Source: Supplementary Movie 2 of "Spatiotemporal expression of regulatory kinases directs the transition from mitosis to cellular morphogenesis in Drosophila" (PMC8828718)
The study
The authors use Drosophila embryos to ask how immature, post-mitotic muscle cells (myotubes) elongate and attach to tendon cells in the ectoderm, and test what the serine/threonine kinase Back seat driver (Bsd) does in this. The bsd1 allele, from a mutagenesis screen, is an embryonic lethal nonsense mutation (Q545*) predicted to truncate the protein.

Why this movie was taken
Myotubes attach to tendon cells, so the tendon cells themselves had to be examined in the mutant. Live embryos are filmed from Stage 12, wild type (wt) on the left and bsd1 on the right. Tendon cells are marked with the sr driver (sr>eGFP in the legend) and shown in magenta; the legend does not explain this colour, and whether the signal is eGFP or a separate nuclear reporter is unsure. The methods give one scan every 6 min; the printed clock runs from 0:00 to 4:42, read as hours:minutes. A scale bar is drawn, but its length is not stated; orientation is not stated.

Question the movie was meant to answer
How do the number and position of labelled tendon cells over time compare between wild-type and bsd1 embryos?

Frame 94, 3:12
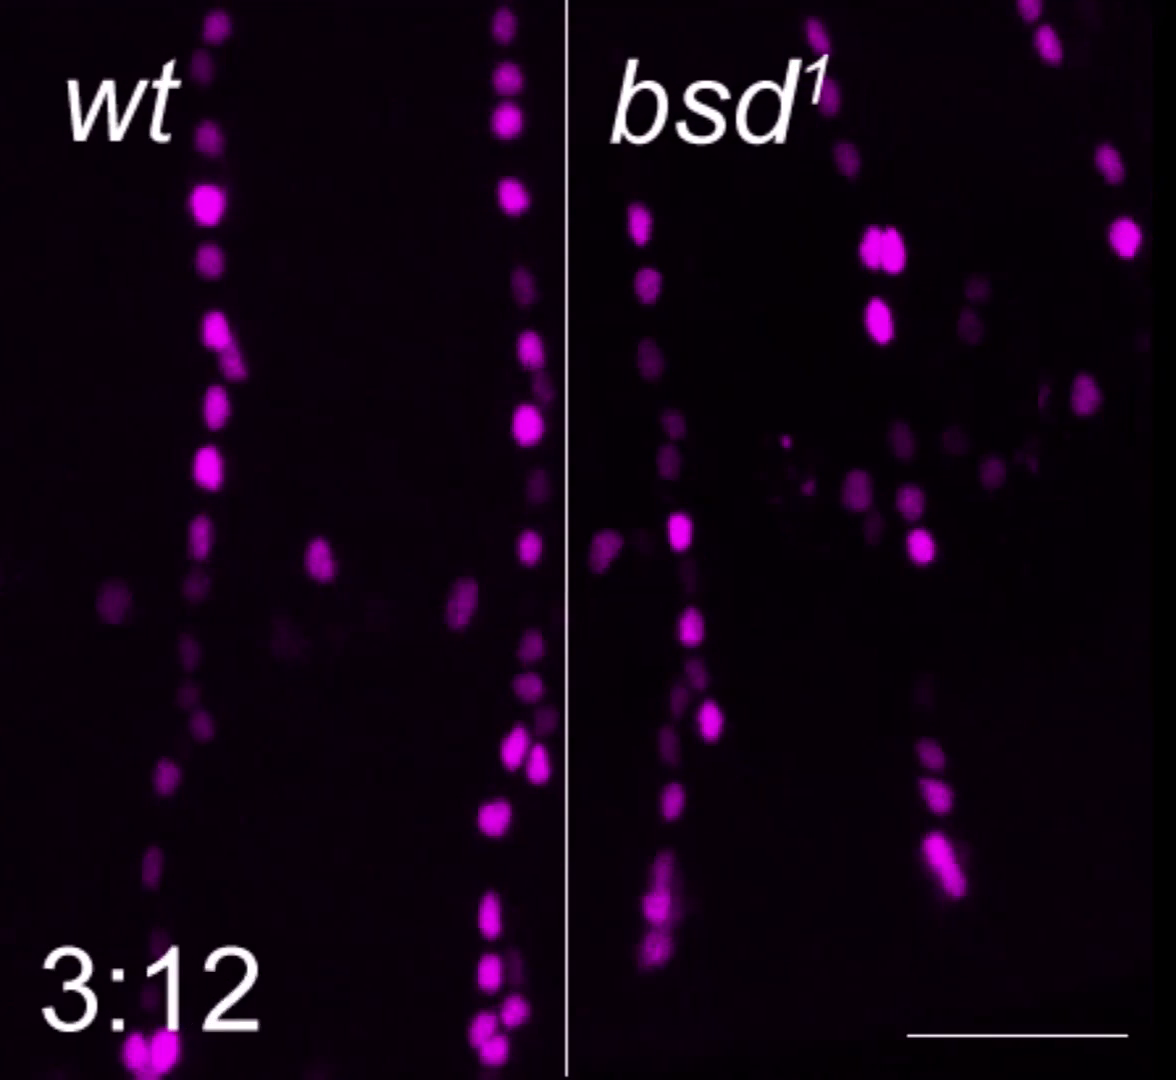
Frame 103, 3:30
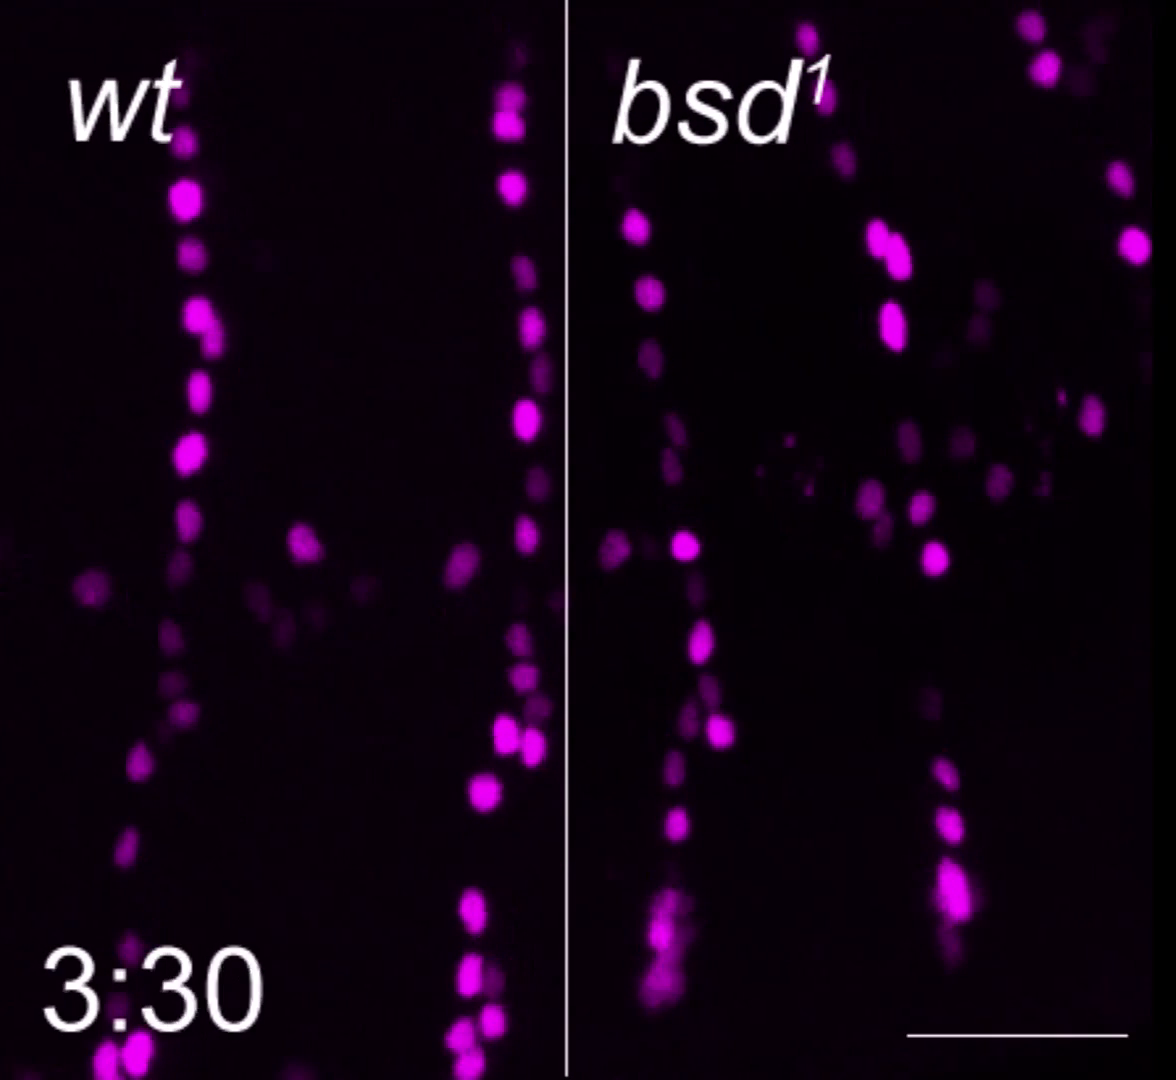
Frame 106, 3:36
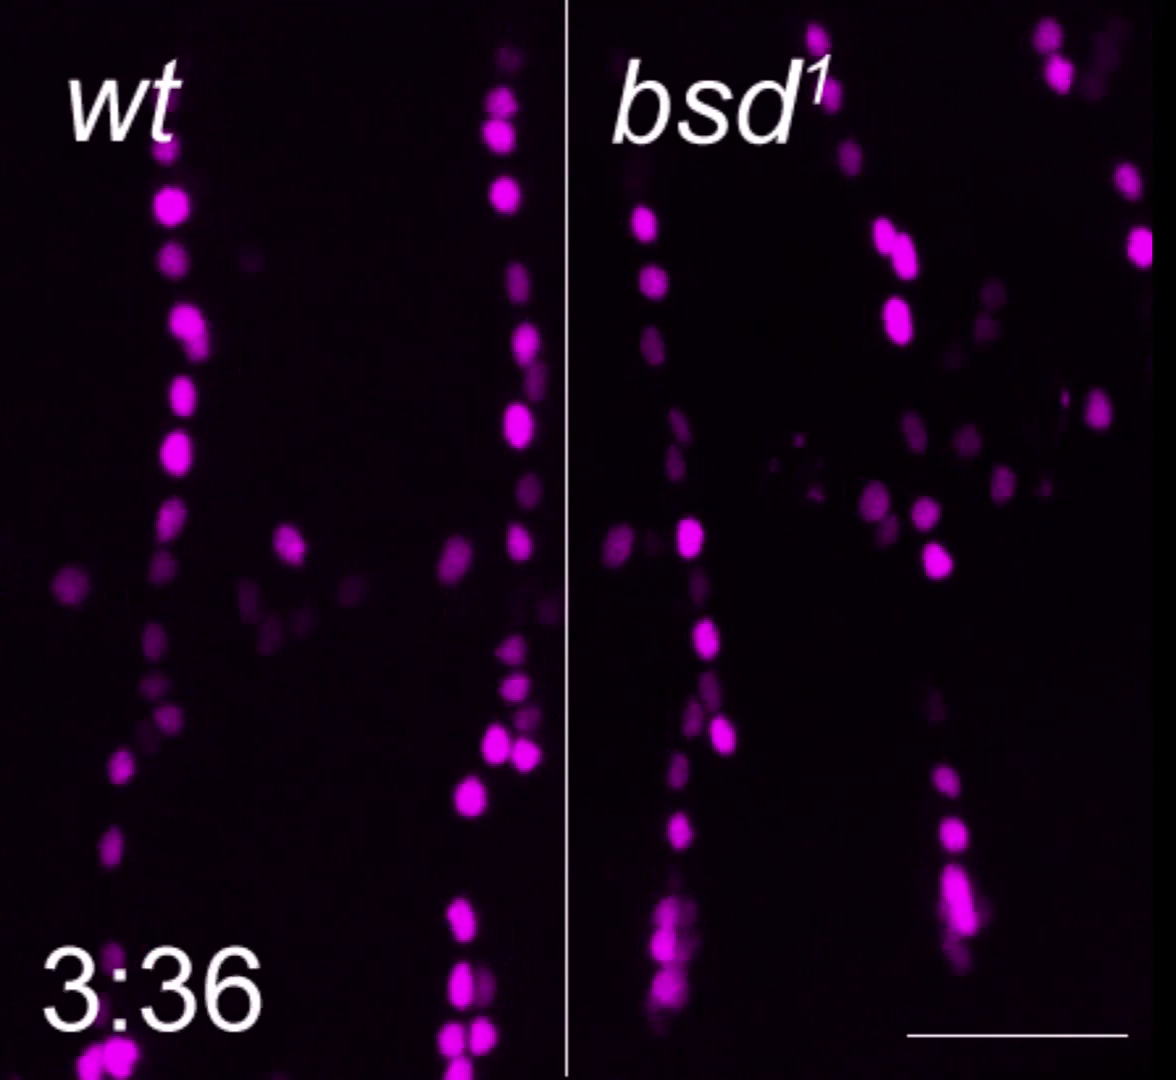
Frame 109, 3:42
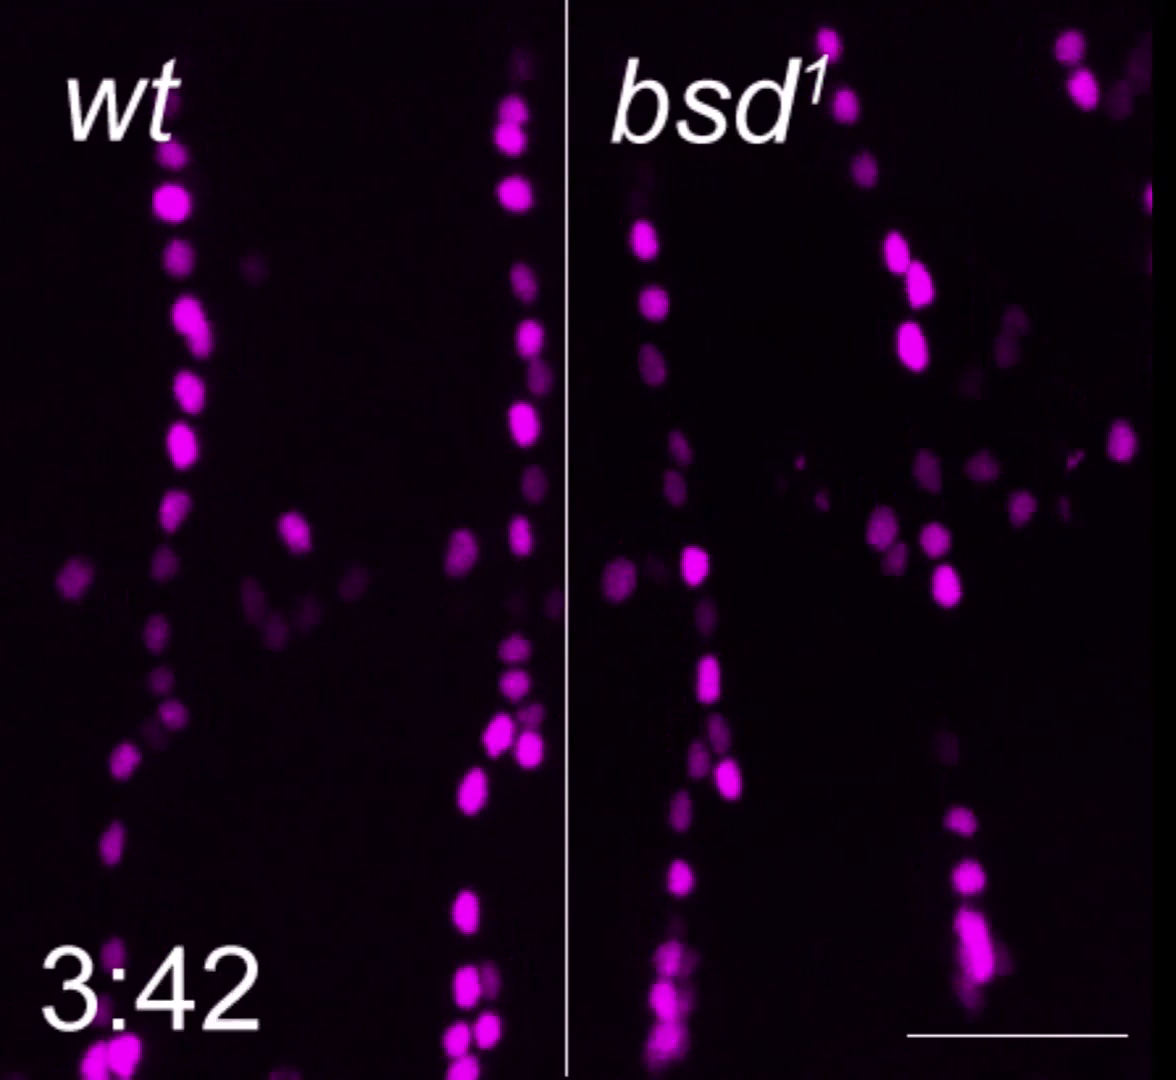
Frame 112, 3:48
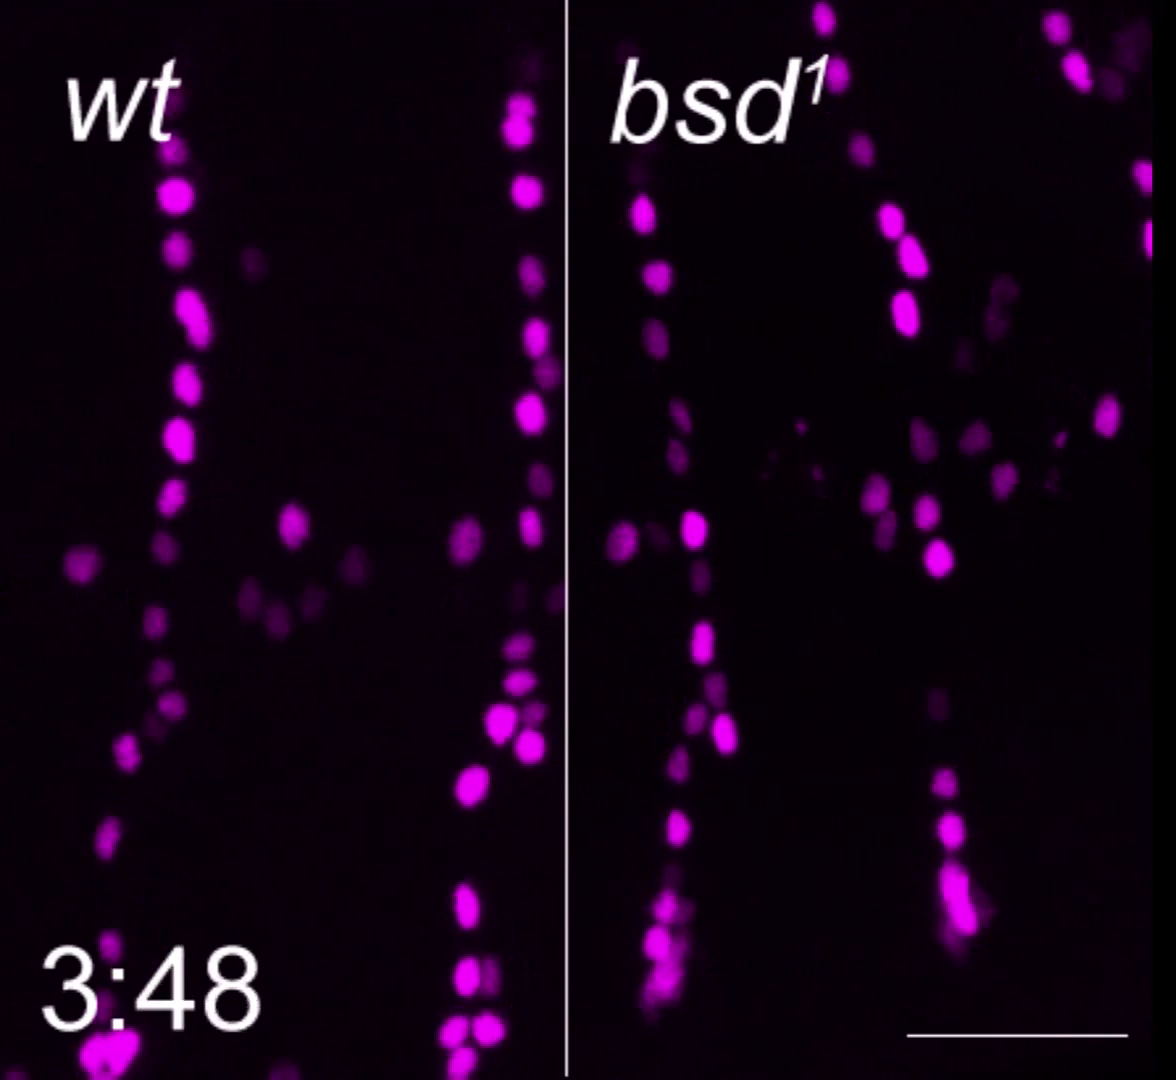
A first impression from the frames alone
A side-by-side pair of tendon cells resolves into single file, steadily, through the back-and-forth tissue strain. Seen in frames: at 3:12 the two bright cells lie side by side at almost the same level above a third. They become oblique by 3:18-3:30, more stacked by 3:42-3:48, and form a single line of three with the cell below from about 4:00 to 4:42. The change keeps its direction through the 3:42-3:48 and 4:18-4:24 expansion and recoil, so those reversals alone do not explain it. Earlier, from about 0:18 to 1:12, the same pair went the other way, from oblique/stacked to side by side. This qualifies the notes' repeated 'without reordering'. Inference: local neighbour exchange or cell-shape change aligns tendon cells into a one-cell-wide file, perhaps driven by tension along the file, and the step still works in this mutant. If the reporter is nuclear, nuclei could slide within fixed cells. A progressive roll that tilts the pair is also possible.

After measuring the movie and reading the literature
One tendon nucleus pair slips into single file
In one mutant fly embryo, two tendon-cell nuclei lying side by side in a column become stacked and more evenly spaced over about 1.5 hours, but of the three pairs measured against their local column only this one did so, and the cause is untested.

The tests that would decide what happened here, membranes in three dimensions and more embryos, are not available, and the test I could run, a repeat in other pairs, came out against a general rule.

In the late Drosophila embryo, tendon cells form dorsoventral columns to which muscles attach. The first reader saw one side-by-side pair in a bsd1 column become single file. For that pair it is so. I fitted the nuclei in every distinct scan and measured them against the local column. From frame 94 to 139 the pair's line turns from 70° to 10°, and its separation along the column grows from 7 to 49 pixels. The span from the nucleus above to the one below stays the same (165 and 166 pixels), while the gaps on either side shrink. A threshold-only shape measure agrees: width over height falls from 1.00 to 0.51. Drift, passive stretch or a roll would not easily produce this, but there is no depth information, so one nucleus slipping over the other remains possible.

The note needs correcting. The change is not steady: about half falls in one six-minute scan. It was reversible earlier, with the pair tilted to 40° at frame 73 and side by side again at 79. The left nucleus lies above the right one at both ends of the movie, so order has not changed overall.

Nor does it repeat. Of three pairs measured against the local column, one became single file. A wild-type pair stays across its column, at 79–89° in late frames, although it seemed to turn when measured against the picture edge. A second bsd1 pair goes from about 40° to 87°, the opposite way. A fourth, wild-type, stays oblique by eye. Local jostling in a crowded column, with mixed directions, fits this as well as any ordering programme.

What is seen is movement of what look like nuclei. Neighbour exchange, tension and myosin are untested. Repacked cells and nuclei sliding in stretched cells fit about equally; lateral epidermal cells do elongate at this stage. Nothing can be said about Bsd, since no measured wild-type pair gives a standard.

The paper says only that tendon cells develop normally and that no obvious translocations were seen; Figs 1 and 6 show muscles. The nearest work shows cells intercalating at segment boundaries during dorsal closure. Tendon rows are known to be incomplete or partly doubled at times. What is left as new is one well-measured pair, of modest interest.

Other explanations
1. Rigid roll, tilt or drift: about 8%. Against: file tilt 11° to 7°, A–T unchanged, L–R gap up while R–T and A–L fall. For: the file drifts over 100 px rightwards after frame 94, and there is no z information.

2. Passive stretch along the file: about 5%. Against: A–T 165 px at 94 and 166 at 139.

3. Depth change, one nucleus slipping over or under the other: about 14%, not excluded. For: the nuclei touch in projection; nuclei disperse in depth during neighbour exchange at an earlier stage (PMC11450824). Against: nothing direct.

4. Identity swap in tracking: about 3%. L and R stay distinguishable in scans 94–109, paths are continuous, and blob shape changes without using identity.

5. A general programme turning pairs into single file: not supported by this movie. 1 of 3 measured pairs; one stays across the file, one goes the opposite way. Chance local jostling in a crowded file fits the mixed directions.

6. A bsd1 phenotype: cannot be tested; one embryo each, and two bsd1 pairs go opposite ways.

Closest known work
Nearest: PMC2882433 (opened). Live imaging of dorsal closure; cells intercalate at the segment boundary, one crosses it, and local tension changes the timing. Same: local rearrangement of epidermal cells at a segment border at this stage. Differs: leading-edge cells, membrane marker, genetics. What is left as new: one pair of sr-labelled nuclei, away from the leading edge as far as the field shows, becoming single file.

PMC6469929 (opened): cells from a row ventral to the leading edge join it during closure. Same kind of rearrangement, different cells.

PMC3918708 (opened): sr-labelled tendon cells form two lines in the embryonic denticle field; lines can be incomplete or partially duplicated; denticulate cells perhaps align after they are formed. Same cell type; ventral, no live pair-to-file event in the passages read.

PMC3071738 (opened): late epidermis goes from disorganized to aligned rows; ventral figures, not tendon pairs.

PMC9148979 (opened): lateral epidermal cells elongate dorsoventrally in pulses during closure; supports the nuclear-sliding variant.

PMC11450824 (opened): nuclei change depth during germband-extension neighbour exchange; earlier stage, a lead for the depth rival.

My ten title/abstract searches found no paper on this exact event; some alignment papers I looked for were not returned.

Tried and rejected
First script failed on a missing library. Blob peaks alone rejected because nuclei split into double peaks; clipped fits used instead, with a threshold check. Angle to image vertical replaced by angle to the local file. My first report's 'wild type makes a partial version' is withdrawn: it rested on image-vertical angles and fails against the local file axis. A–T span not used before frame 70, because the faint nucleus above appears late and its identity is unsure. Wild-type frames 58–61 dropped where both seeds fell on one peak. Searches for two alignment papers did not return them.

